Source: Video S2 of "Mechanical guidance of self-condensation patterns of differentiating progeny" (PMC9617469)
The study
The authors make polyacrylamide hydrogels whose stiffness varies from place to place, coat them thinly with Matrigel, and ask how the stiffness pattern affects the collective organisation of mesenchymal cells and of the cell mixtures used to make liver bud organoids.

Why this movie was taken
It is the two-cell-type case in a series of MSC alone, HUVEC/MSC, and HUVEC/MSC plus iPSC-derived hepatic endoderm. Human umbilical vein endothelial cells and human bone marrow mesenchymal stem cells (HUVEC:MSC 1:4, 2 million cells in total) were plated on a gel designed with a stiff central region (about 111 kPa, about 4 mm across) surrounded by a soft region (about 4.5 kPa). No drug was added. Time-lapse fluorescence, single panel; the printed clock runs from 0 to 36 h. Green and red are fluorescent signals from the cells; the text does not say which colour marks which cell type. The stiff/soft boundary is not marked and there is no scale bar.

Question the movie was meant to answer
How does the distribution of the co-cultured cells over the patterned gel change with time, if at all, and does it differ between regions?

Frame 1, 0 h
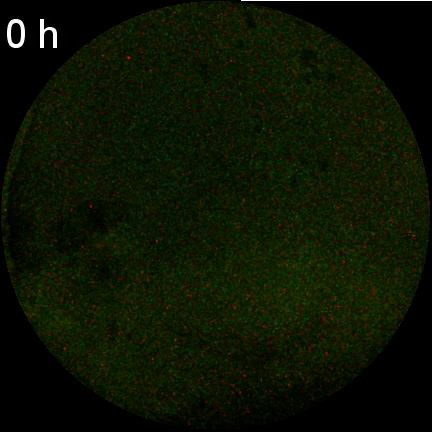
Two human cell types have just settled together as a dense, nearly unbroken lawn, and they have not yet organised into any collective pattern. Bone marrow MSCs outnumber endothelial HUVECs four to one. Both should grip the thin Matrigel coat through integrins, while MSCs pull on the gel and on their neighbours with actomyosin. In earlier liver-bud work, MSC contraction drove such mixtures to condense. The outcome should depend on a contest between tension across the cell layer and anchorage to the gel. A stiff gel resists pulling and lets focal adhesions mature, whereas a soft gel yields. By surrounding a stiff centre with a soft zone, the experiment asks whether stiffness alone can decide where this mixture stays, moves or gathers.

At 0 h both labelled populations lie finely intermixed across the whole gel, with no large clusters, cords or cleared zones, and the stiff centre cannot be told from its surroundings. One label is widespread and the other is more speckled. The seeding ratio would suggest MSCs and HUVECs respectively, but the study's MSC-only film shows MSCs in the channel that is speckled here, so the labels stay unassigned. A few dark patches near the margin and a broad area about a third brighter than the rest, off to one side of the centre, probably reflect uneven seeding or illumination rather than a response to stiffness. Individual cell shapes are unresolved, so attachment and spreading cannot be judged.

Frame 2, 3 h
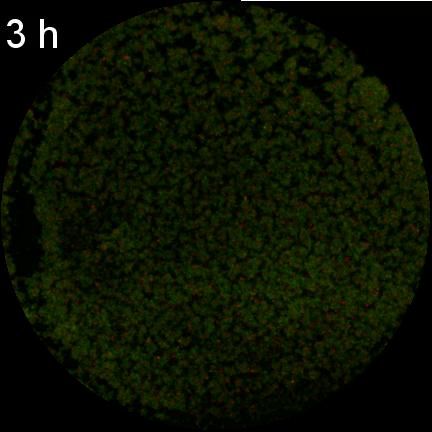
Within three hours the cells have pulled together locally, breaking the lawn into thousands of small, irregular clumps joined by narrow bridges and separated by cell-free gaps. This is too fast for growth to explain, so existing cells have been redistributed. Probably cadherin contacts and actomyosin tension between neighbours are outpacing integrin anchorage to the Matrigel; passive sticking of loosely settled cells could also contribute.

Clumping occurs almost everywhere, centre included, so it does not yet reveal the stiff region. It is coarser near parts of the margin, where a large rounded aggregate has formed and the layer has drawn away from one edge. That may be an early effect of soft gel, but the widest gaps opened around patches already dark at 0 h, so thin seeding probably gave tension weak points to tear. Both labels remain mixed within clumps, with no sign that the two cell types are sorting apart.

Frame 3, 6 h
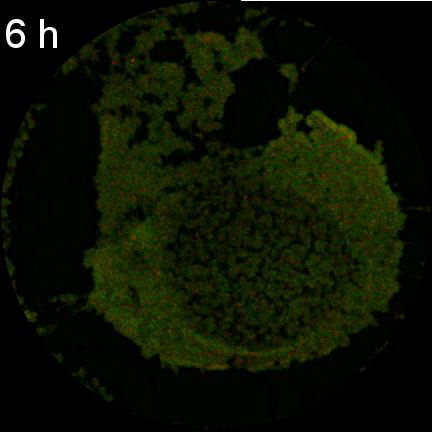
The cell layer is now contracting as a connected sheet, and its centre and surroundings have begun to behave differently. Its edge has torn free of the margin nearly all round and drawn inward, leaving stranded clumps and thin, probably taut tethers. Outer clumps have merged into a dense belt, brighter because cells are packed or piled together. This favours actomyosin tension over passive sticking.

Inside the belt, a roughly round patch keeps its 3 h texture of small clumps and gaps. It is probably the stiff region, where stronger adhesions hold cells in place while those on soft gel slip inward. If so, its 4 mm width implies edge retraction of roughly 1 mm in three hours, too fast for individual crawling. Alternatively, contraction starting at free edges may not have reached the centre yet. Retraction is uneven: the layer on one side is torn by large holes, perhaps where it was thin. Both labels remain mixed.

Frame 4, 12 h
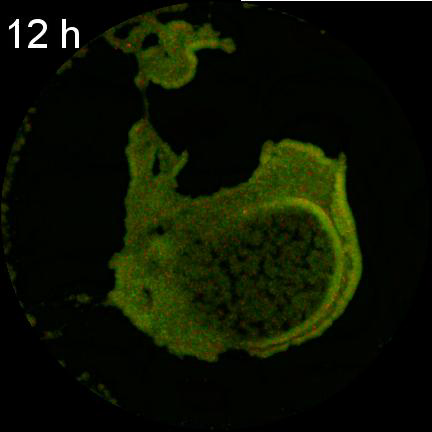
The sheet is still contracting, and total cell cover has fallen by about a third since 6 h, but cells deep in the central patch resist being gathered in. The sheet's free edges have moved farther inward, smoothing and thickening on one flank, while the side that was full of holes at 6 h has torn almost through: one piece has condensed near the margin, tied to the main body by a single probably taut strand.

The remaining patch keeps its small clumps and gaps, even though the retracting edge now lies close beside it. Individual clumps there can still be recognised and have shifted together by only about a tenth as far as the fastest edge, with almost no compression between them. That weakens the idea that contraction simply had not arrived, and favours stronger integrin anchorage on stiff gel. A dense, smooth rim now borders the patch on that flank, parallel to the thickened outer edge. Mobile cells are probably piling or folding against anchored ones; a tensile, purse-string-like band is another possibility.

The area that still shows clumps and gaps has nevertheless shrunk by more than half. Because its interior hardly compressed, the loss is at its borders: cells there have been drawn into the dense layer, or the layer has slid over them. A bright speck at one border moved inward farther than the interior clumps, which fits sliding there. The visible patch is therefore not a fixed map of stiffness. Both labels remain mixed.

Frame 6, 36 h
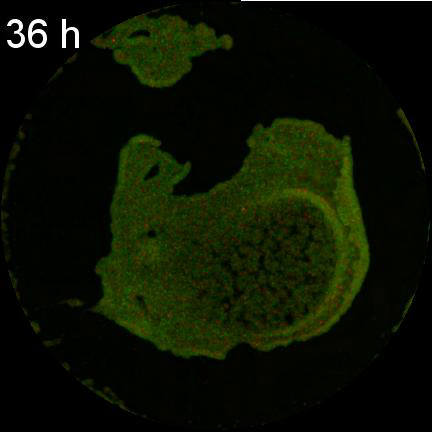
Contraction has partly reversed: by 36 h the main sheet covers about 13% more area than at 12 h, spreading outward on most flanks instead of condensing into a compact bud. The picture stamped 24 h is an exact copy of the 12 h one, so it cannot show when contraction stopped or re-spreading began. On the flank opposite the rim, small holes have moved outward with the edge, while a speck beside the patch has barely moved. That suggests bulk stretching around an anchored region, not just crawling at the margin. The patch's clumps have shifted together slightly, toward the arm that spread most, so their hold is firm but not absolute.

Both rims are fainter and broader, losing about a third of their peak signal while the total signal over the dish falls only about 6%. Bleaching is therefore a minor part, and piled cells are probably flattening and spreading as tension relaxes and adhesion matures. Total label does not rise, so nothing here shows that proliferation drives the spread, although a diluting dye would hide it.

The strand to the separate piece is gone, and the arm it tethered has shortened and blunted, consistent with earlier tension. That piece has partly closed its holes.

The patch keeps its clumps and gaps, although some gaps have filled, so its earlier shrinkage has not led to collapse. This fits strong anchorage on stiff gel, but it lies off-centre in the dish, so that identification remains uncertain. Both labels remain mixed, with no visible endothelial network.

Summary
Actomyosin tension probably drives this HUVEC/MSC layer, with cell–cell adhesion passing the pull between cells and integrin anchorage to the Matrigel-coated gel opposing it. At 0 h the two populations formed a mixed, nearly continuous lawn. By 3 h it had broken almost everywhere into small, bridged clumps. By 6 h the outer clumps had merged into a dense sheet whose edge had retracted from most of the margin, while clumps in a roughly round inner patch stayed almost exactly where they were. By 12 h the sheet had contracted further and torn almost in two where it was full of holes at 6 h, and a dense rim bordered part of the smaller patch. By 36 h the strand between the two pieces was gone, the main sheet had regained about 13% in area, the rims had broadened and faded, and the patch persisted. The 24 h picture duplicates the 12 h one, so the turning point is undated. Total signal stayed within about 10%, so redistribution of cells accounts for most of the change. Strong anchorage probably helped stop the sheet condensing into one bud, but it is not enough alone: in the study's MSC-only film on a patterned gel, the sheet kept shrinking to 36 h. Weaker or waning contractility in the mixture is therefore a serious alternative.

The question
The movie answers this partly. Distribution clearly changes with time: near-uniform at 0 h, clumped at 3 h, gathered around an inner patch at 6 and 12 h, then partly re-spread at 36 h. It also differs between regions from 6 h onward: outer cells retract about 1 mm and merge (if the patch is the 4 mm stiff zone), whereas patch cells hold their places and stay sparser and clumped. This fits stronger anchorage on stiff gel. The patch's width at 6 h, about two fifths of the dish, also matches a central disc that a circular gap marks off in the three-cell film. Net movement toward the patch could include collective durotaxis; in theory, competition between traction and contractility decides whether a layer spreads or contracts, and a stiffness gradient can move it either way (PMC8786814). However, the stiff boundary is unmarked, and the patch is off-centre, shrinks by 12 h and partly overlies the brightest area at 0 h. Gaps at 3 h opened mostly where the layer was dimmest at 0 h, and no uniform gel is shown, so stiffness is not proven as the cause.

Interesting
1. Two parallel dense bands, one bordering the patch and one at the outer edge, are clear at 12 h on one flank only. Similar bands form in the MSC-only film, so they do not need HUVECs. They could be piled cells, folds or contractile cables. The bands are certain, their nature is not; confocal sections, phospho-myosin staining and laser cuts would separate these.

2. Contraction partly reversed by 36 h here, but not in the MSC-only film, where the main mass had more than halved between 12 and 36 h. HUVECs, the lower MSC number, falling myosin activity, maturing adhesions or new matrix could allow re-spreading; proliferation could contribute. I am confident of the spread, not the cause, and there is one film per condition. Traction microscopy, late myosin inhibition and blocked division would test it.

3. The patch shrank by more than half between 6 and 12 h although its interior barely moved or compressed. A bright speck at its border hardly moved from 3 to 6 h, shifted inward by 12 h about four times as far as the interior clumps, then nearly stopped. If it is the same cell or clump throughout, border anchorage slipped and then held while the interior stayed put. Confidence is moderate. Denser imaging with sparse nuclear labels and gel-embedded beads marking the stiffness boundary would show whether cells slid or the gel deformed.

